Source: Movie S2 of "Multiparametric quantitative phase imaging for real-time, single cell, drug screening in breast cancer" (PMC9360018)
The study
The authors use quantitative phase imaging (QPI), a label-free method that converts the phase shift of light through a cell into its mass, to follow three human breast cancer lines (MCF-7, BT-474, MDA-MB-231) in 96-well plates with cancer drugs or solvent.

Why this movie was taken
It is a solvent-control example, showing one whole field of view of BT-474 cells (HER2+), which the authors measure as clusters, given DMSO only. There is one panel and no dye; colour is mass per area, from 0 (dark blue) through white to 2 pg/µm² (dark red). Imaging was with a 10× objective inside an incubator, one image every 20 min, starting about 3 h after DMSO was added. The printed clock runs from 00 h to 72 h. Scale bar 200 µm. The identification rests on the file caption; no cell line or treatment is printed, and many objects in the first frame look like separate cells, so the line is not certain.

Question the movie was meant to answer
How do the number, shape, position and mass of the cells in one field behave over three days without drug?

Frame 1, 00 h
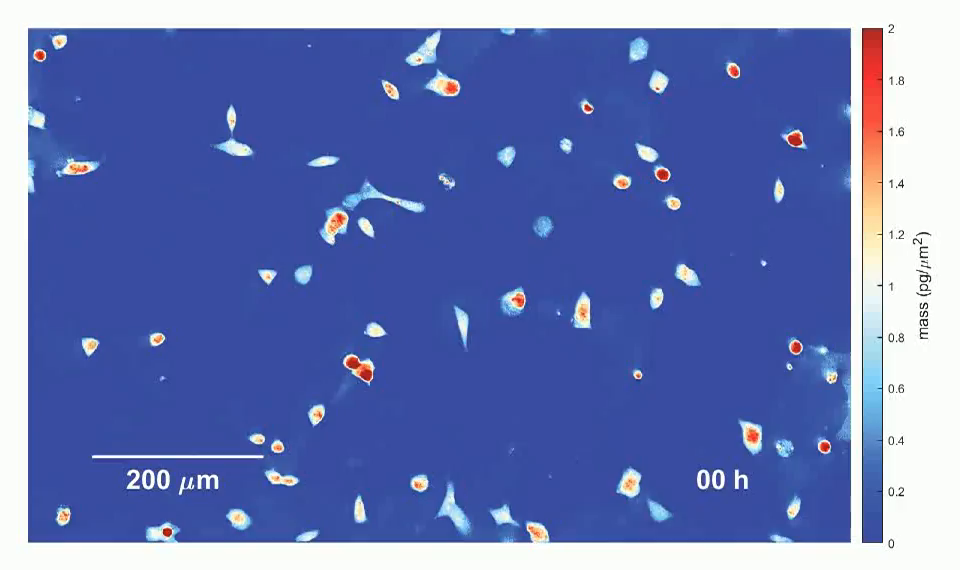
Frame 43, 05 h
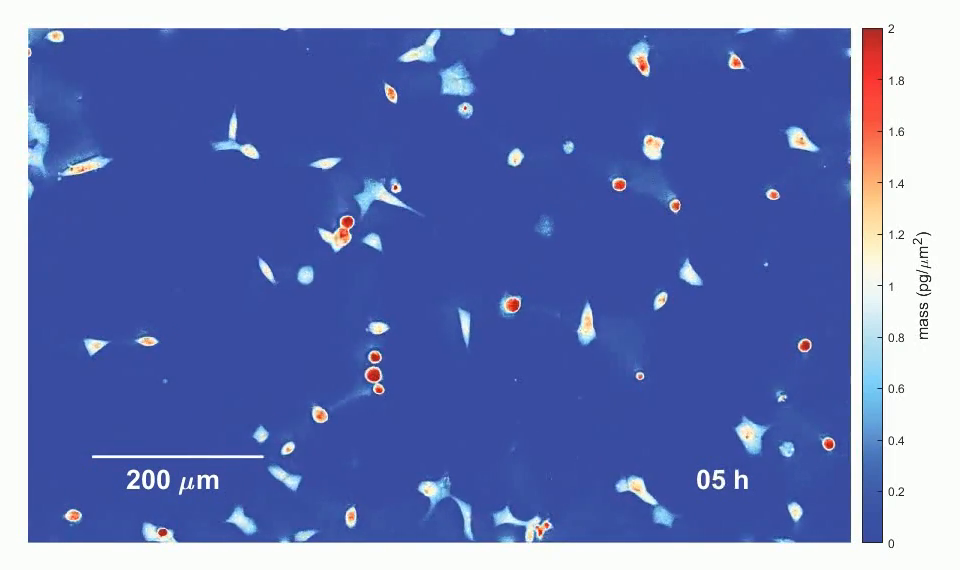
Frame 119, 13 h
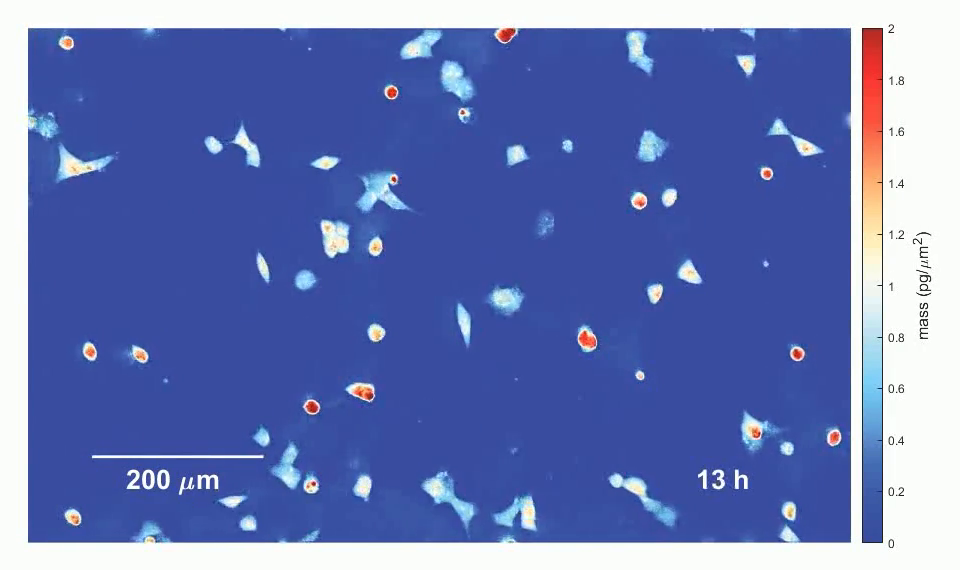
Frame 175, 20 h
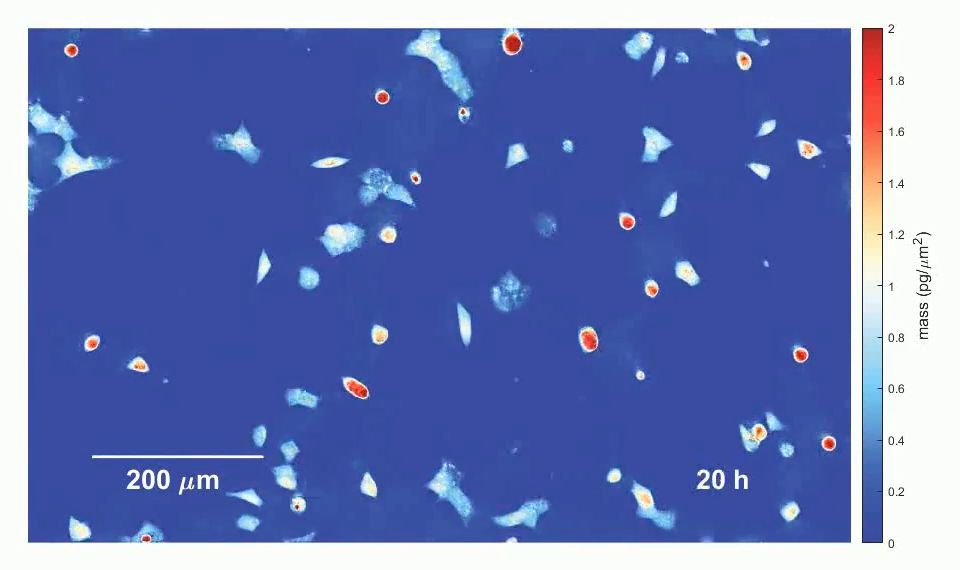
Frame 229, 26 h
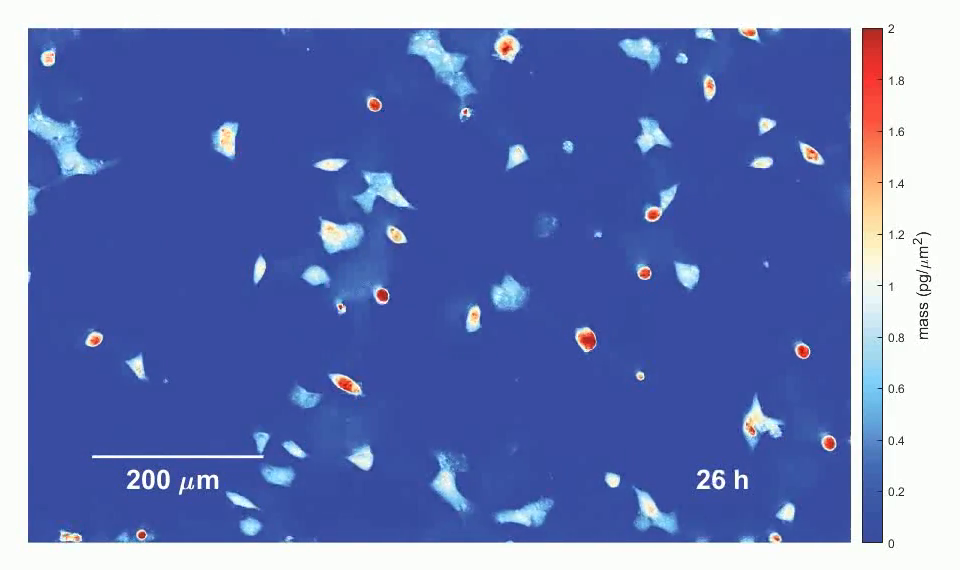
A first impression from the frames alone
Cells that stay round for a day or more later divide. Seen: the right-edge cell is a dense ball in nearly every sampled frame from 00 h and pinches into two lobes at about 68 h. The upper centre-left cell is a dense ball in most samples from about 12 h, gives two bodies at about 47 h, and leaves two parting spindles by 64-66 h. Known: mitotic rounding usually lasts about an hour, and much longer rounding is often read as arrest, detachment or death. Inference: these cells seem to be loosely attached interphase cells that can still divide, so a rounded, untreated cell need not be arrested or dying. This matters for drug screens that score rounding.

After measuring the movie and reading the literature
One long-rounded cell grows, then pinches in two
In an untreated field of slow-growing breast cancer cells, one cell stayed nearly ball-shaped for 67 hours, about doubled its measured mass and then pinched into two lobes, so in this one case a long-lasting round shape did not mean that growth had stopped.

What could not be tested comes first: there is no DNA, cell-cycle or adhesion marker, and the movie ends four hours after the key event. Interphase, completed division and cause are therefore inferred.

Most adherent cells become balls for only about an hour, to divide. The first reader named two untreated cells that seemed round for a day or more and then divided. I checked all 216 images.

The right-edge cell was followed in 216 of 216, with no second dense cell beside it in the sampled crops. It was nearly circular in 96.6% of images before 67.7 h, though less so at 16-34 h. Its clipped mass was almost flat for 16 h, then rose, in all from 247 to 506 pg. Between 67.3 and 67.7 h it pinched into two lobes. The lobes merged in outline again and never parted. The Movie S5 object also shows touching lobes that merge in outline after cleavage.

The upper cell fits the claim less well. It was a ball for 21-23 h, partly flattened from 34 to 45 h, rounded again and cleaved at 47 h; two bodies were clearly apart at 63 h. Its final rounding was short and its mass rose only from about 250 to 320 pg.

So 1 of 2 named cells went from long ball straight to a pinch. Of six objects with ball runs of 12 h or more in this field, two cleaved and one did so directly; one of the rest hardly grew and one looks too heavy to be one ordinary cell. A further ball flattened without visible division.

The detector found no such runs in MDA-MB-231 (0 of 60) or MCF-7 (0 of 7) controls, but is weak for MCF-7 colonies. No second BT-474 field exists.

For the right-edge cell, growth as a poorly spread interphase ball is the best reading (about 0.7). Failed division, mitotic arrest or a small clump remain possible; the authors count several cells in the S5 object.

Supplementary Fig. S3a,b shows this field, labelled BT-474, and the growth rate fits Fig. 3c. Keyword searches found nothing on long-round cells. Figs. 2 and 5 and other supplement pages were not viewed. The authors judge health by mass, which this case favours. Interphase rounding (PMC10165398) and anchorage-independent growth (abstracts) are known; what is new is one followed cell.

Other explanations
1) The pinch of A is a shape change or failed division: about 0.15. For: it rejoins in outline, no daughters part. Against: sudden, at doubled mass, like S5.
2) Long mitotic arrest: about 0.07. For: round and dense. Against: steady mass gain over about 50 h. B's flattening argues against one unbroken mitosis in B only. The third ball may be mitotic slippage; untested.
3) A is a compact clump of more than one cell: about 0.05. For: the authors call the S5 object 3 cells growing to 6 (Fig. S3e,f), though in the movie it rounds to one ball and splits into two lobes, so cell number per object is uncertain. Against: A starts as a smooth 14-15 um ball of about 250 pg, within the range of the single-cell masses of Fig. 1g (another line).
4) Growth from focus, clipping or reconstruction error: about 0.03. Against: footprint and mass rise together; other balls do not all rise.
5) Cell swapping or death: <0.02 each; no gap in 216 images, and mass gain.

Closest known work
Nearest paper opened: PMC10165398 (keyword passages). Same: cells round in interphase after partial loss of adhesion, stay viable in suspension and can respread. Differs: enzyme-induced in HeLa, short, no growth-and-division record in the passages read. Left as new: one followed BT-474 cell that about doubles its mass as a near-ball before a cleavage-like pinch.
Abstracts only, not opened: PMC11489281 (tumour-cell lines switching between suspension and adherent growth), PMC7289443 and PMC8016986 (anchorage-independent growth in HER2+/ErbB2-linked breast lines); PMC7393350 (mass of adherent MCF-7 and HT-29 through the cycle). Anchorage-independent growth makes the finding expected in kind. The search covered titles and abstracts only.

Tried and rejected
First track without jitter correction lost A in 8 images; the corrected one with a wider gate lost none. Rejected: cell swapping in A; repeated or spliced frames (regular 3-frame hold); B as one ball until division; B as a full doubling. B's track from about 60 h falls below threshold as daughters spread and is not used for mass. A's single-image mass drop at 67.7 h (to 274 pg) comes in the image where it first pinches and is not read as true loss. Fates of the other balls were not fully scored.

